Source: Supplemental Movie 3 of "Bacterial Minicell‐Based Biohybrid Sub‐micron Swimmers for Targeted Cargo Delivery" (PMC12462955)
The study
The authors isolate minicells, chromosome-free and non-dividing vesicles about 400 nm across with a few flagella, from an E. coli MG1655 strain lacking the minCDE operon and evolved for motility. Biotin displayed on the minicell surface binds streptavidin-coated magnetic nanoparticles, making "minicell biohybrids" that they test as drug carriers.

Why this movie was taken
It belongs to the magnetic control experiments, on biohybrids without drug. A five-coil electromagnet mounted on an inverted microscope (100x oil objective) applies a uniform field, 10 mT according to the methods, in the image plane, and its direction is changed in 90° turns. There is one grey transmitted-light panel, with no fluorescence, after a title card. The arrow marked B gives the field direction; the green line is taken to be the software track of one object, though the text does not say so. The label "1x" is taken to be playback speed. Scale bar 5 µm; frame interval not stated.

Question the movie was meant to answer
How does a minicell biohybrid move when the direction of the applied field is changed?

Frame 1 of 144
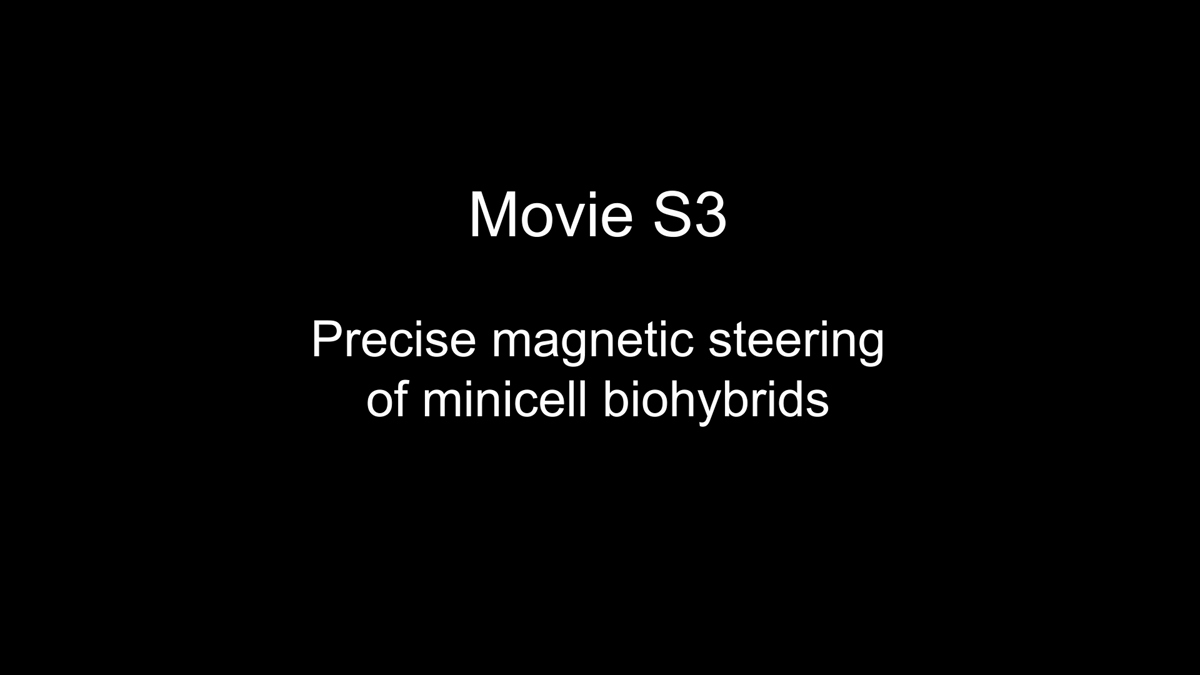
A minicell biohybrid is a bacterial swimmer with a magnetic steering element attached. Without the Min system, E. coli can divide near its poles and pinch off small vesicles that carry membrane, cytoplasm and sometimes flagella, but no chromosome. Such a minicell cannot grow or divide. As long as its inherited membrane machinery sustains a proton-motive force, though, its flagellar motors can turn and push it forward. Here, biotin on the surface holds streptavidin-coated magnetic nanoparticles.

A body about 400 nm across is easily turned by Brownian motion; for a bare sphere of that size, heading would be lost in roughly a tenth of a second or less, although trailing flagella should slow this. A uniform field exerts torque on a magnetic moment but essentially no net pull, so the expected division of labour is that flagella supply thrust while the particles set the heading. The 90° field turns test this: a propelled, aligned biohybrid should bend its path after each turn, whereas a passive one might rotate but should only diffuse or drift with flow.

This frame is only the title card, so no biohybrid, motility or field response can be seen yet. "Precise magnetic steering" is the authors' claim, still to be tested against the track.

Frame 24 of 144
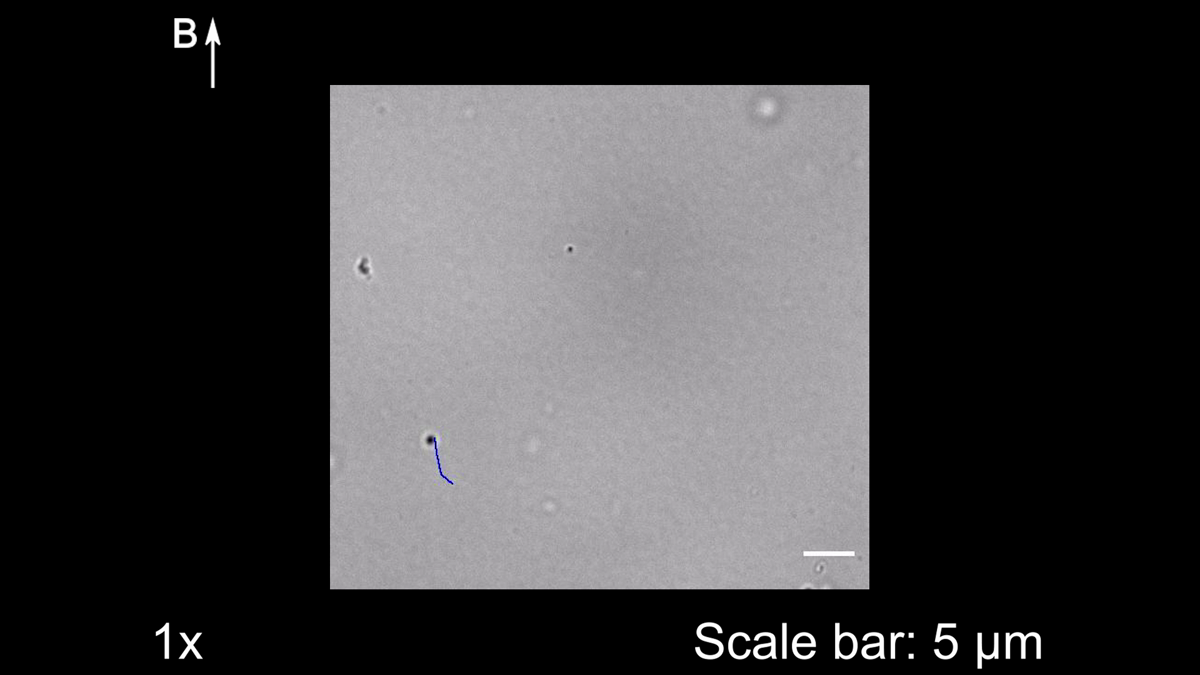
The tracked object, presumably a minicell biohybrid, has moved roughly 5 µm. Its path begins obliquely, then bends into a nearly straight run of about 3.5 µm, within some 10° of the field direction now shown. A likely reading is that flagella push while torque on the bound nanoparticles holds the heading. A run this long relative to a 400 nm body would be unusual if Brownian rotation were reorienting it freely.

The bend could mark alignment with the field, but the field direction at that moment was not seen, so it cannot yet be called a response to a turn. Without a frame interval or earlier positions for the neighbouring bodies, flow, or a pull from an imperfectly uniform field, also remains possible. The dark spot is nearer 1 µm across, through optical blur, extra particles or both, and shows neither flagella nor separate parts. The next 90° turn is the better test.

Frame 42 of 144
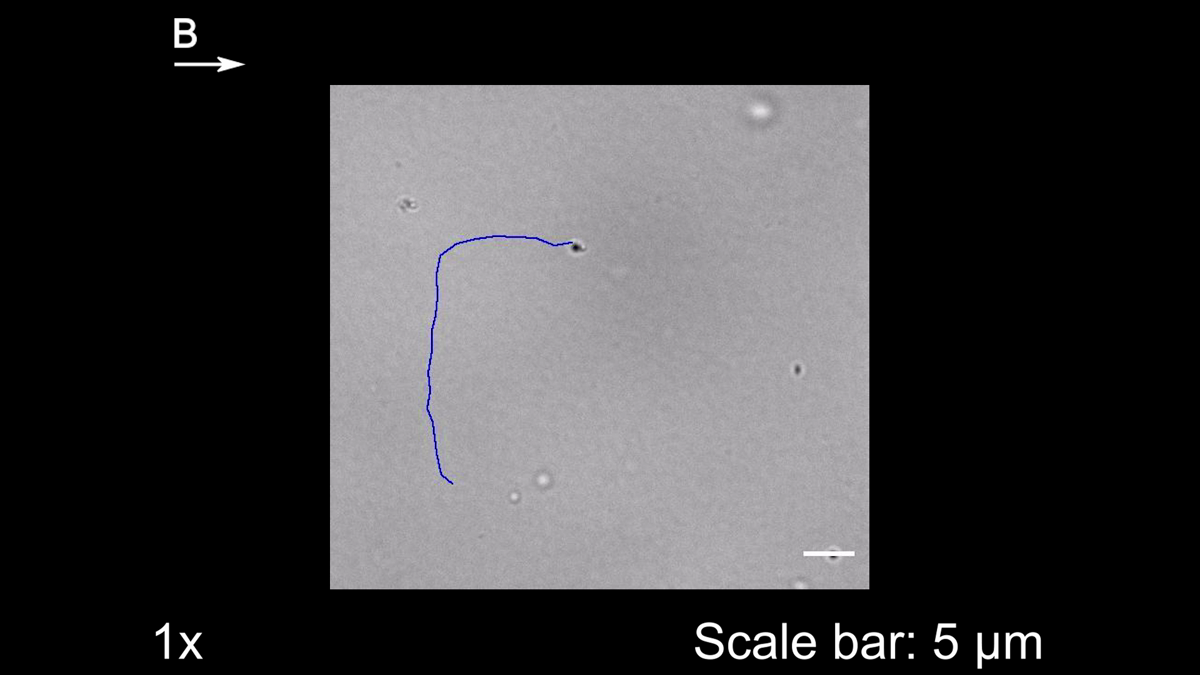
The biohybrid now gives the steering response that the earlier notes could not confirm: it keeps its thrust while its heading follows the field. It advances about 14 µm along the first field direction before the field rotates 90°. It then carries on roughly 4 µm, rounds a curve a few micrometres across within about three frames, and runs about 12 µm along the new direction. Most steps are 1.5 to 2 µm per frame, through the corner as well. The delay fits magnetic torque turning the body against viscous drag.

Its neighbours argue against shared flow. A small dark body hardly moves, a clump follows both field directions and swings its long axis round, and another body travels about 6 µm straight against the new field before stalling in the last two frames. Opposite headings suit self-propelled bodies whose magnetic moments are mounted facing forward or backward, or one whose motors push it backward, and make a common gradient pull unlikely. Flagella remain unseen.

The biohybrid has now reached the small dark body and its last step shortens to about 0.9 µm, so contact, chance overlap or a tracking swap is possible.

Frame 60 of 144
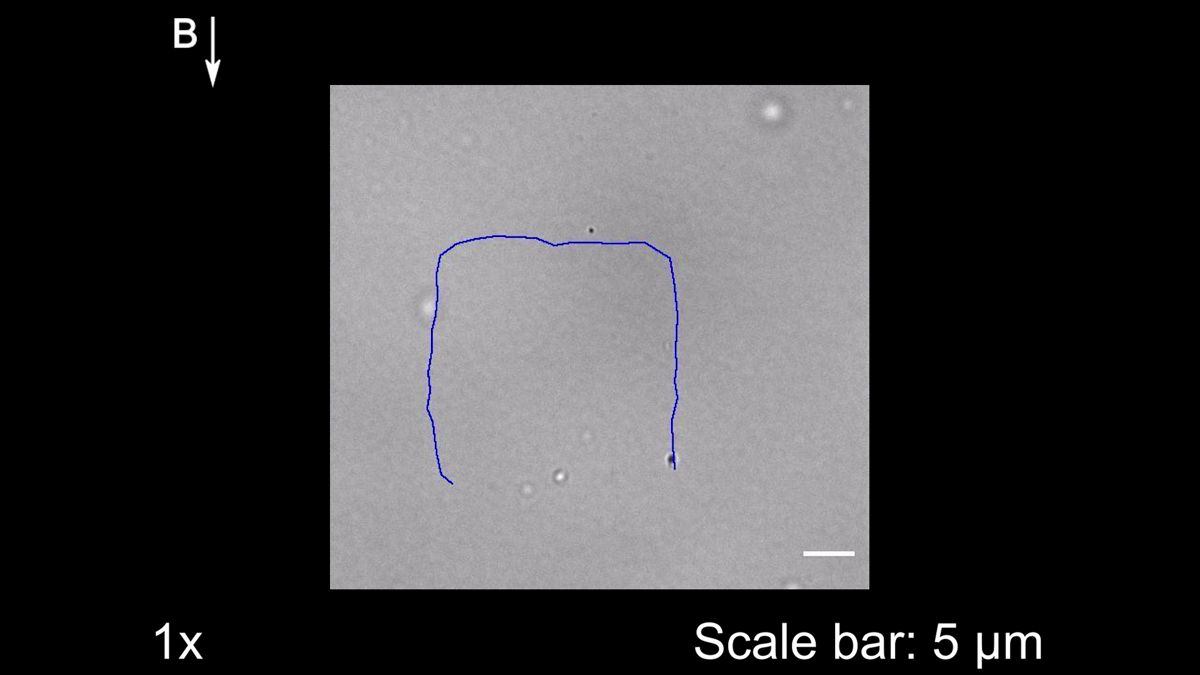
The biohybrid steers through a second 90° field turn in the same sense: it finishes about 9 µm along the old direction, cuts a corner roughly 3 µm across, and runs about 20 µm along the new one. It covers roughly 4 to 6 µm per three frames with no stall at the corner, as expected if thrust persists while magnetic torque rotates the heading.

The earlier meeting was a brief overlap: the small dark body stays behind, shifting only about 2 µm, so capture did not occur and a tracking swap is unlikely. It and several pale bodies shift just 1 to 2 µm, too little for bulk flow to explain the run.

The neighbour that had swum against the previous field, then stalled, turns back while that field is still unchanged and runs about 5 µm with it, at slightly over 1 µm per frame, before leaving view. Neither a steady pull nor flow would do that. A motor reversal is a likely guess, and it means that opposing the field need not reflect a backward-mounted moment, as I suggested.

The clump also turns and travels about 10 µm with the new field while defocusing, so it is changing depth. No clear mover opposes the field after this turn, and flagellar propulsion remains an inference.

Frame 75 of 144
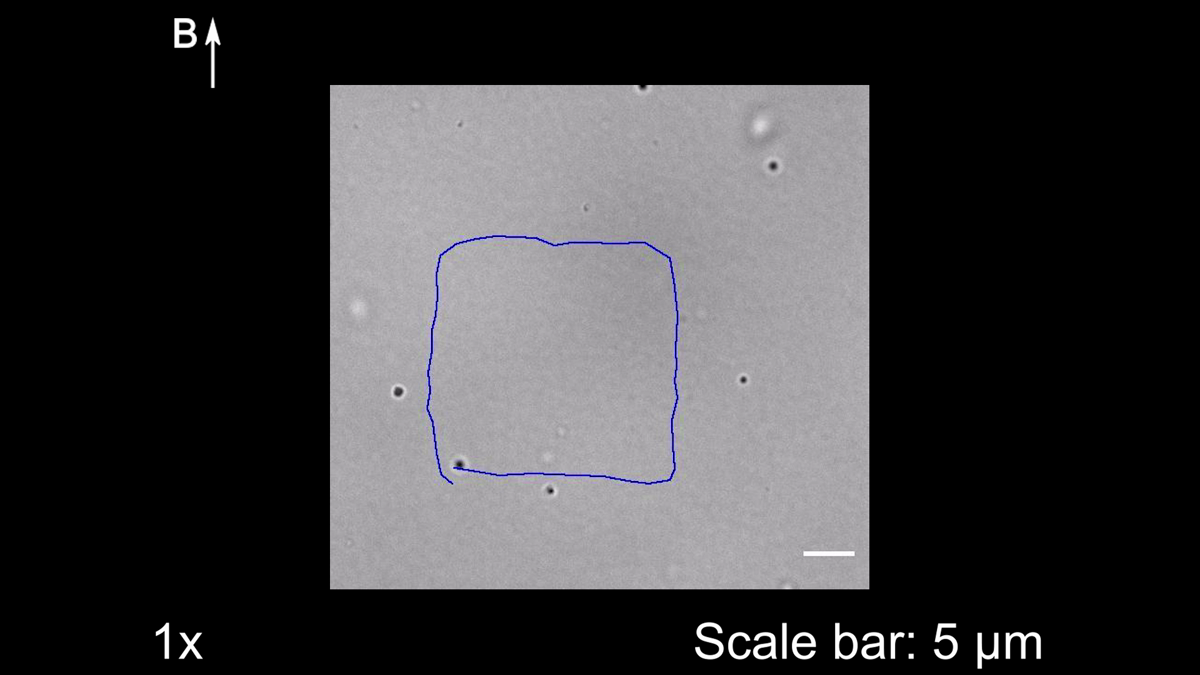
The biohybrid steers through a third 90° turn and nearly closes a square. It carries on about 2 µm along the old direction, bends within a few micrometres as the field rotates, then runs about 21 µm along the new field, ending some 2 µm from where its track began. Choosing the field's sense three times out of three suggests a lasting, polar magnetic moment. An induced moment would mainly align an axis and, at 90°, might turn either way.

Three dark neighbours head three ways under this one field. One entering beside the square's first side moves about 6 µm against it, another travels about 12 µm with it, and a third, entering far from the track, moves about 6 µm straight across it. No common pull or single flow does that; it fits self-propelled bodies with differently mounted or weak moments. A defocused body also drifts about 7 µm with the field, so local flow at other depths is not excluded.

A neighbour passed en route stays behind, so no capture occurred. The field has just turned again, with no clear bend yet.

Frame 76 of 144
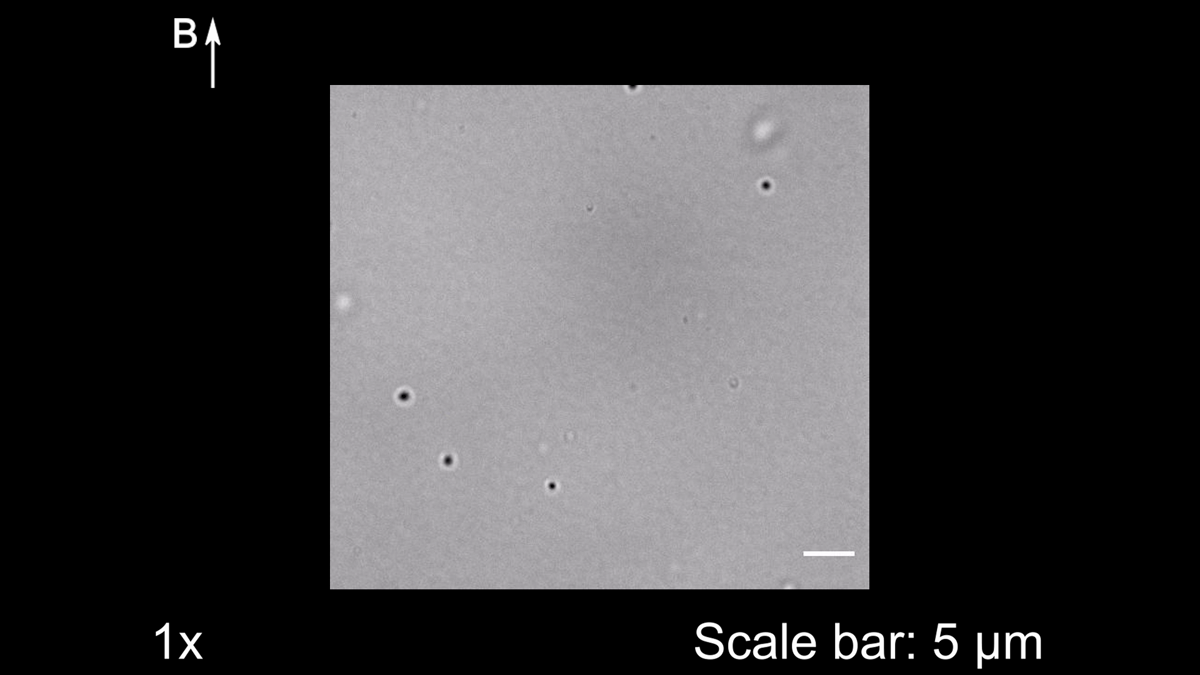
The biohybrid has probably only begun its fourth turn. It lies about 1 µm further along the old direction but only about 0.4 µm along the new field. The lag at the first two corners fits this: magnetic torque must overcome viscous drag before the flagella's presumed thrust points the new way. A displacement this small could also be Brownian, so no completed response can be claimed.

The software track has ended here, but identity is not in real doubt: the body moves little more than 1 µm while the next dark body is over 7 µm away. Its neighbours take steps of ordinary length, so the recording runs on without an evident gap.

The neighbours do not move together: a dark body on the far side of the field of view shifts about 2 µm against the new field, while the one near the square's last side moves about 0.5 µm with it. The larger opposite displacement mildly supports self-propulsion over a common pull, perhaps with a reversed moment, but one step cannot settle it.

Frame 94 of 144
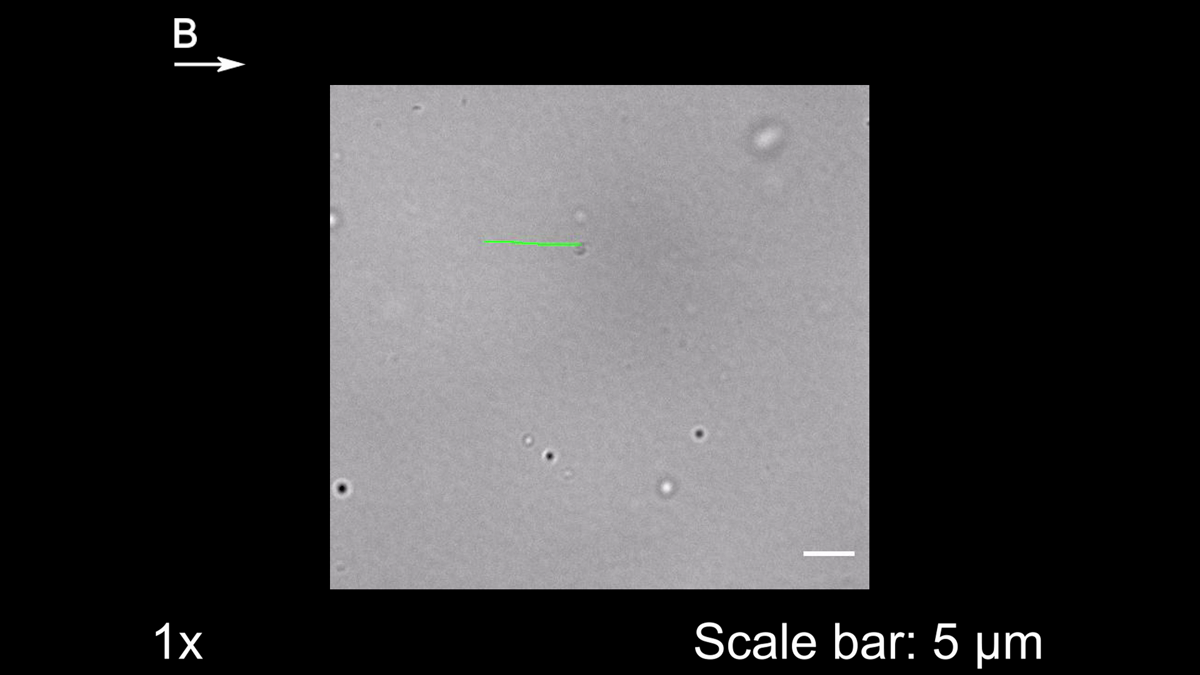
The biohybrid completes its fourth turn and takes a fifth, so heading keeps following the field while thrust continues. Although the software track is absent at first, the body can be followed step by step: it never moves more than about 2.5 µm between frames and no other dark body comes within 3.5 µm. It starts slowly, covering about 3 µm in three frames while it swings round, then makes 5 to 6 µm per three frames, ending about 20 µm along the field. When the field rotates again, it rounds a tight corner and runs about 11 µm along the new direction. Its restarted track covers only this last leg, and it blurs at the end, so it is probably swimming out of the focal plane.

A nearby dark body moves against the first field, then drifts roughly 2 to 4 µm against the next, as a reversed moment would predict. The far-side body, however, keeps its original course after the second turn while losing focus. That weakens my reversed-moment reading for it: weak magnetic loading, or flow at another depth, may fit better.

The body that had swum with the field along the square's last side is now poorly steered too. It crosses the first field for about 4 µm, then turns sharply back while that field is unchanged, as a motor reversal would do.

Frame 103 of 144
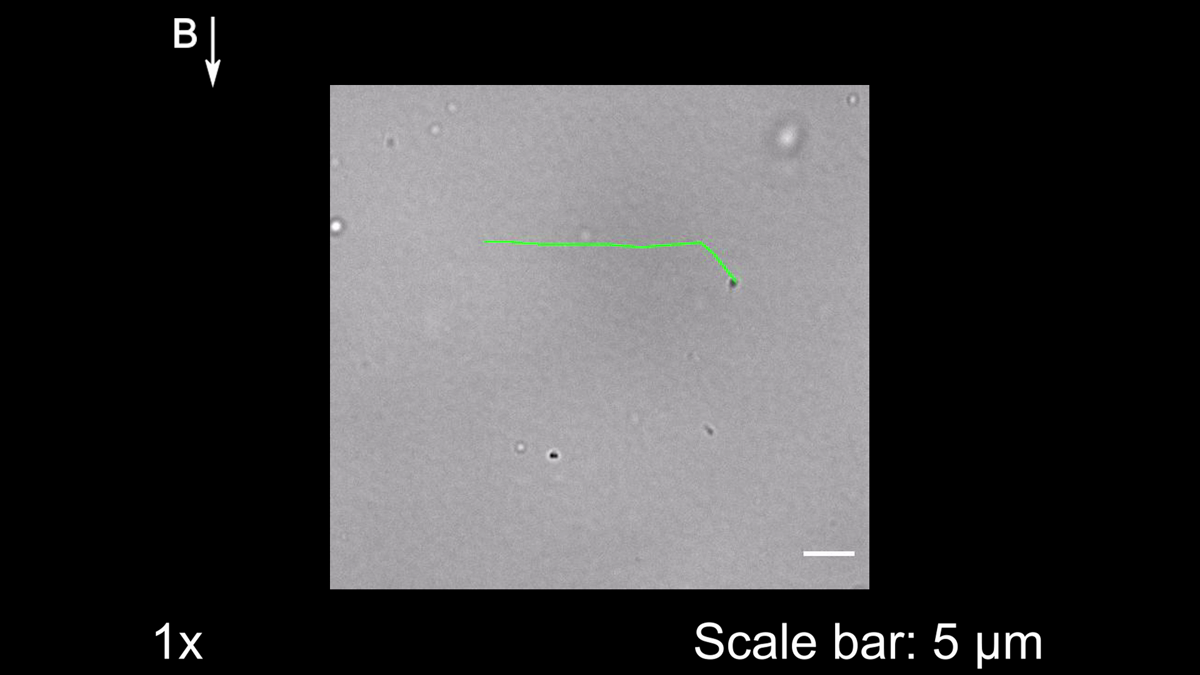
The biohybrid holds its heading for about 12 µm more along the old field direction, then starts its sixth turn when the field rotates. Its path tilts by roughly 30° in the first step and about 70° by the third, covering about 5 µm after the bend. The turn is not quite complete, as expected if magnetic torque gradually rotates a body that keeps being pushed. On the way it did leave the focal plane: its dark centre turns pale for about seven frames, then darkens again. It swims on at about 2 µm per frame meanwhile, so the field holds its heading in the plane while its depth is free to wander.

Two neighbours strengthen the case for self-propulsion. The far-side body, followed by continuity, travels about 10 µm straight across the earlier field and exits, in focus near the end, so a weakly magnetic swimmer now fits better than flow at another depth. Another dark body, the one that turned back before, moves about 4.5 µm against the field, then reverses again before the field changes. A steady common pull would not do that; motor reversal is one guess. A third only jitters by about 1 µm.

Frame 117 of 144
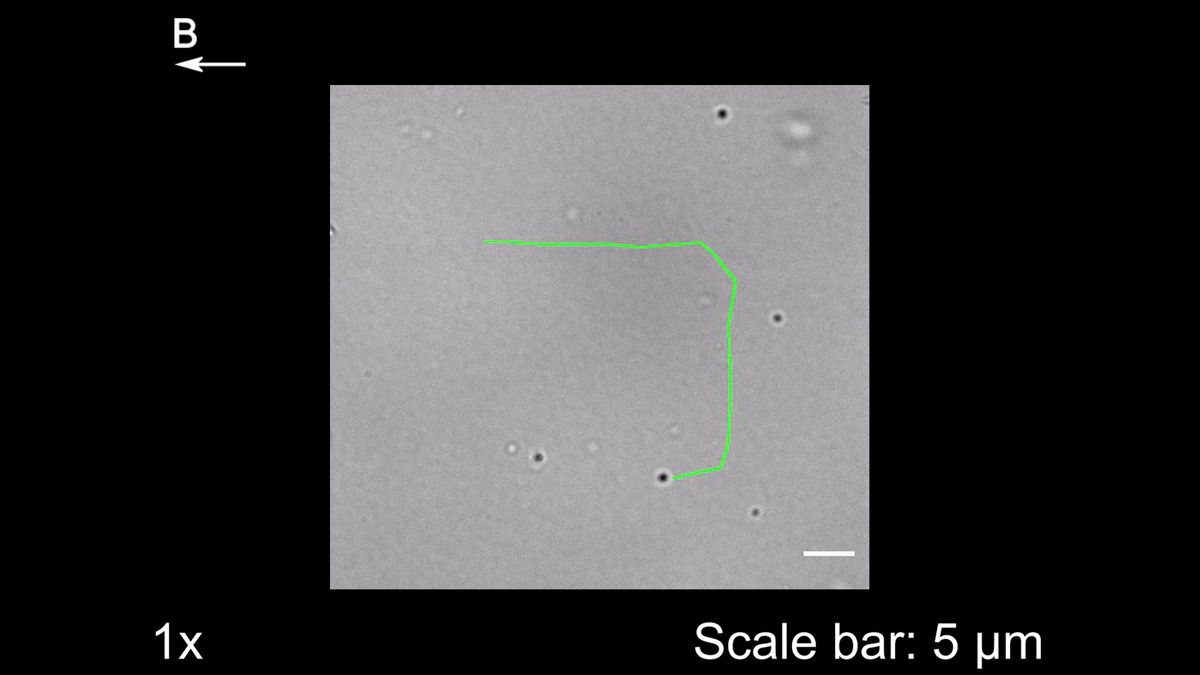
The biohybrid completes its sixth turn and takes a seventh, so magnetic torque keeps resetting its heading while propulsion continues. It straightens to run about 18 µm along the field at roughly 2 µm per frame. After the next 90° rotation it rounds a tight corner and covers about 6 µm within some 10° to 15° of the new direction. Its last two steps shrink to under 1 µm per frame. A neighbour slows less over the same frames, so uneven sampling may contribute; weaker thrust or tilting out of the plane are other guesses.

That neighbour, the one that has reversed before, is the best local control. It passes within about 3 µm of the biohybrid, both in focus, while curving round to advance against the field, which neither shared flow nor a common pull readily explains. After the field turns, though, it keeps moving almost straight across it for about 4 to 5 µm. A weakly magnetic swimmer therefore fits it better than a firmly reversed moment. Another dark body shifts only 1 to 2 µm, consistent with Brownian motion or slow drift.

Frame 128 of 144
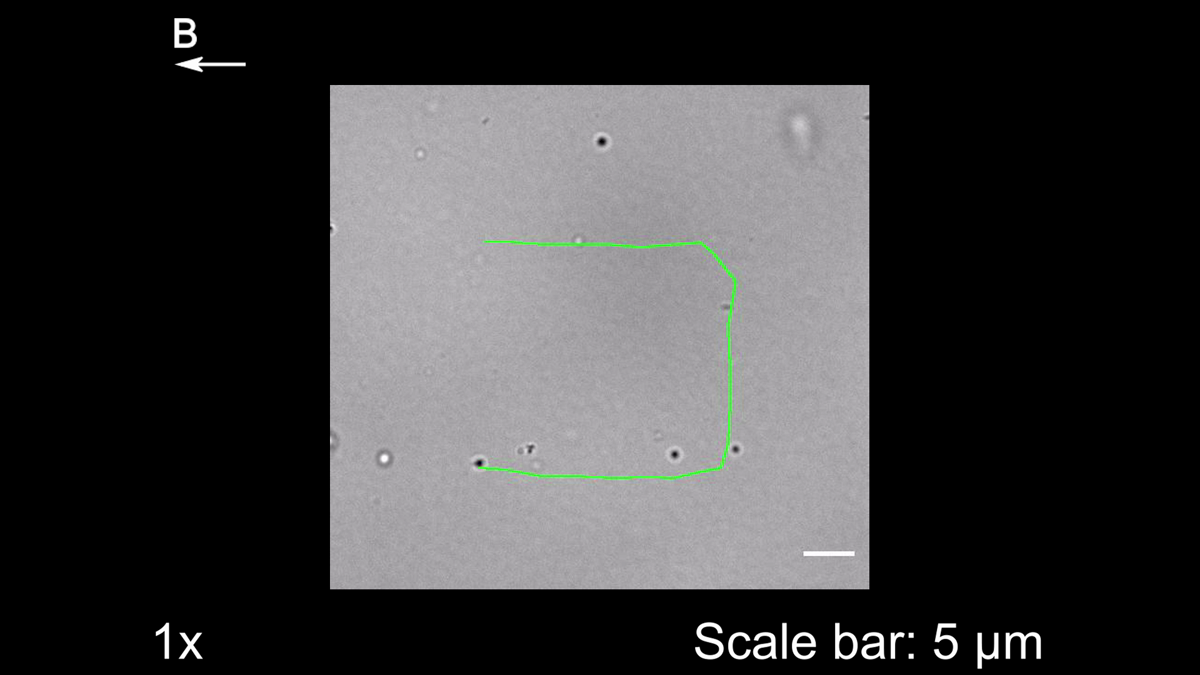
The biohybrid holds its seventh heading with sustained thrust while the field stays fixed: it advances about 18 µm along the field at roughly 1.3 to 2 µm per frame. The slowdown in my last note was therefore brief and gives no sign of lasting thrust loss. Near the end its path veers by about 10°, shortly after it passes within some 3 µm of a dark body. Brownian rotation or hydrodynamic interaction could do that, and magnetic torque limits such drift rather than abolishing it. The passed body stays behind, jittering by about 1 µm and showing lobes, as it has at times before, so it may be a small tumbling aggregate, with a separate pale body beside it; the biohybrid did not capture either.

The neighbour that had been swimming across the field now stalls for a frame and backs sharply along its own path, then runs about 13 µm mostly across the field, curving only slowly toward it. The field has not changed, so the switch is its own: probably another motor reversal in a weakly steered swimmer.

Other bodies also obey the field unequally. One runs about 12 µm with it and one about 10 µm obliquely. Another enters and travels about 6 µm, partly against the field, while changing depth. Differing magnetic loading or moment orientation probably explains this spread better than common flow or pull.

